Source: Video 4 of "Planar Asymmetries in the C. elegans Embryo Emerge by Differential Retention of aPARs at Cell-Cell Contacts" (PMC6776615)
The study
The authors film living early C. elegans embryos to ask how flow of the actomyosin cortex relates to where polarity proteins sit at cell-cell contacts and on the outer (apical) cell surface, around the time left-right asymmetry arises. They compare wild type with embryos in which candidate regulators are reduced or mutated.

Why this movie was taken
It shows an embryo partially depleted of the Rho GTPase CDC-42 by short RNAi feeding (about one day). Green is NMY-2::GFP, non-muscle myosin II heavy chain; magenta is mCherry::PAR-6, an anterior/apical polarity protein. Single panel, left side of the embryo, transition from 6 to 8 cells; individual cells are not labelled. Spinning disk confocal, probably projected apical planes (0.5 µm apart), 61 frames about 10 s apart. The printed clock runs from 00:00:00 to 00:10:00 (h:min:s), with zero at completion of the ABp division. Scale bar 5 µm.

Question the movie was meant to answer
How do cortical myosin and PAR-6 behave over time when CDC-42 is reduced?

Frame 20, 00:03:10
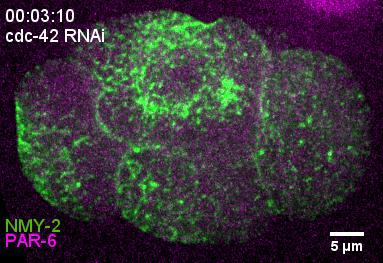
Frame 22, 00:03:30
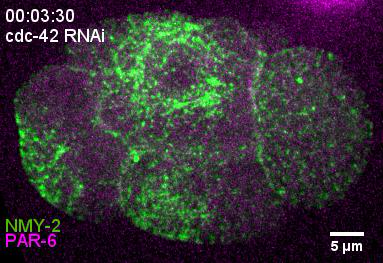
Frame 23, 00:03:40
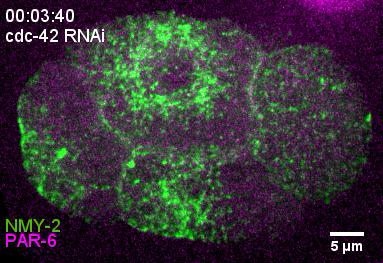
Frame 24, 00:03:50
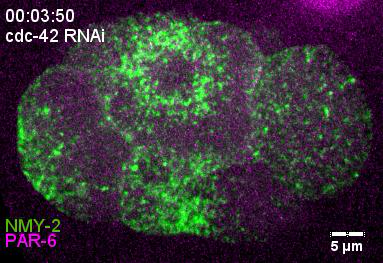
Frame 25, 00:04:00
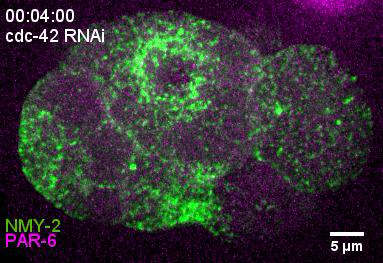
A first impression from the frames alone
ABpl's myosin ring stalls around a centre that lacks both NMY-2 and strong PAR-6, at roughly the size of the nucleus beneath. Seen: the NMY-2 ring narrows from 3:00 to 4:40, stalls open while still dense, then widens. Its centre stays almost free of NMY-2, and PAR-6 is weak and lies around the centre rather than filling it. By about 4:10 the centre is already a sharp dark disc. It looks continuous with the disc called the nucleus from 7:00, so the nucleus may sit under the ring about 3 min earlier than my notes say. Known: centrosomal Aurora A and nearby asters can suppress cortical contractility in the zygote. Inference: a dense PAR-6 cap cannot be what excludes myosin here, so a nucleus- or centrosome-derived inhibitory signal, or physical obstruction by the nucleus, could set the radius where the ring stops. PAR-3 or aPKC, not imaged here, remain alternatives, as does clipping of the top of a domed cell.

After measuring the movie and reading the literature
Myosin ring halts around a PAR-6-poor centre
In one worm embryo with reduced CDC-42, the ring of motor protein on one cell's outer surface stops closing although PAR-6, thought to hold it open, is nearly missing; the dark centre is probably in large part the shadow of the nucleus, and what stops the ring was not tested.

What stops the ring could not be tested here: no file shows myosin with PAR-3, a nuclear or centrosome marker, or a z-stack. What follows about cause is inference.

Myosin flows from cell contacts to the middle of ABpl's outer surface and gathers as a ring. In wild type PAR-6 fills the ring, and the authors propose that this cap resists flow. The finding asks what keeps the ring open when CDC-42 is reduced and PAR-6 almost absent.

The observation holds in this one embryo. The inner radius falls from 5.2 um at 2:30 to 2.2 um at 4:50-5:10 while the ring is still bright, then widens. Few puncta lie inside. PAR-6 is a weak arc around the centre.

The dark centre mixes two things. Until 3:50 it is near cytoplasm level; between 4:10 and 5:10, depending on the measure, it drops well below. In the one gsk-3 embryo, with no ring, a disc darkens at the same time, radius 2.6-3.0 um, and Fig S5B shows such a disc with PAR-3::GFP. A re-formed nucleus under the cortex fits both. So the reader's earlier nucleus is probably right, but the sharp disc is then not a clean measure of cortical exclusion.

The nucleus or centrosome as cause of the stall is not supported. The wild-type ring closes further, to 1.2-2.0 um; the pac-1 ring in Video 5 closes to a solid cap, though another pac-1 embryo keeps a small hole (S3C). One embryo each, so not excluded; centrosomal Aurora A acts on the zygote cortex.

PAR-3 is the leading alternative. In the cdc-42 embryo of Video 9 it arrives as a ring and fills the centre by about 5:00; Fig 4B and S5B agree, and Fig 5G finds no significant loss at 280-320 s. Against it: PAR-3 is lower at 240 s, still partly hollow at 4:10, and its cap (about 4.9 um) is wider than the hole and reaches the ring's peak; pac-1 also keeps PAR-3 while its ring closes. I put it at about 45%, with flow simply ending at about 30%.

The source paper already reports the result: a stable ring without a discernible PAR-6 domain, collapsing in 22% of 9 embryos, with S3B showing this sequence. Left over is a modest caution that the hole is probably part nuclear shadow, and the point that about 7 of 9 rings stay open with little PAR-6.

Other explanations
(a) Flow ends by cell cycle or low contractility before closure. For: every ring narrows then dissipates; flow slower in cdc-42 RNAi (3.2 against 6 um/min, paper; Fig 2D). Against: the ring is still dense at the stall. About 30%. (b) Nucleus or centrosome sets the radius. For: disc lies beneath; ring and disc stay within about 0.6 um from 3:50 (not independent); centrosomal AIR-1 lowers cortical ECT-2 in zygotes (PMC9799973). Against: stall at 2.2 um here and 1.2-2.0 um in wild type, below the 2.6-3.0 um disc in gsk-3 (1 embryo each); pac-1 closes to a solid cap (centre 150-180), but whether its nucleus lies beneath is not shown; puncta reappear over the gsk-3 disc region at 9-10 min, in a later cell-cycle phase. About 10%. (c) Clipping of a domed cell: PAR-3 or PAR-6 fills the centre in sister embryos and methods project the apical planes, but this file has no stack. About 10%. (d) Residual dim PAR-6 suffices: about 5%; it lies around the centre, not in it. (e) Bleaching or display cannot make a bright ring with a dark centre.

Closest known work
Nearest opened: PMC6776615, the source itself: same ring, same missing PAR-6, same PAR-3 cap. Left as new: only the note that a nuclear shadow probably contributes to the hole, and the radii (one embryo per condition). PMC5640629 (opened, passages): mouse 8-cell embryo, Par complex enters an apical actomyosin domain and excludes actomyosin; different animal, no CDC-42 loss. PMC9799973 (opened, passages): centrosomal Aurora A lowers cortical ECT-2 in the zygote with distance; relevant to the rival, not tested in ABpl. PMC5563072 and PMC10238861 (search abstracts only, not opened): distinct PAR-3- and CDC-42-dependent aPKC assemblies; PAR advection in the zygote.

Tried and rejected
Search for a nuclear shadow beside the closed pac-1 cap mostly hit the edge of its search box and was discarded; by eye a dark patch lies to one side at 4:10-5:10 but may be bare cytoplasm. Ring-disc centre agreement rejected as evidence (one channel, one search). pac-1 disc positions after closure drift and are unusable. The late gsk-3 rows and first PAR-3 block of a check were cut off by the output limit; PAR-3 was re-run in a check. A simple PAR-3-fills-the-hole match was not borne out in size (about 4.9 um against 2.2 um).

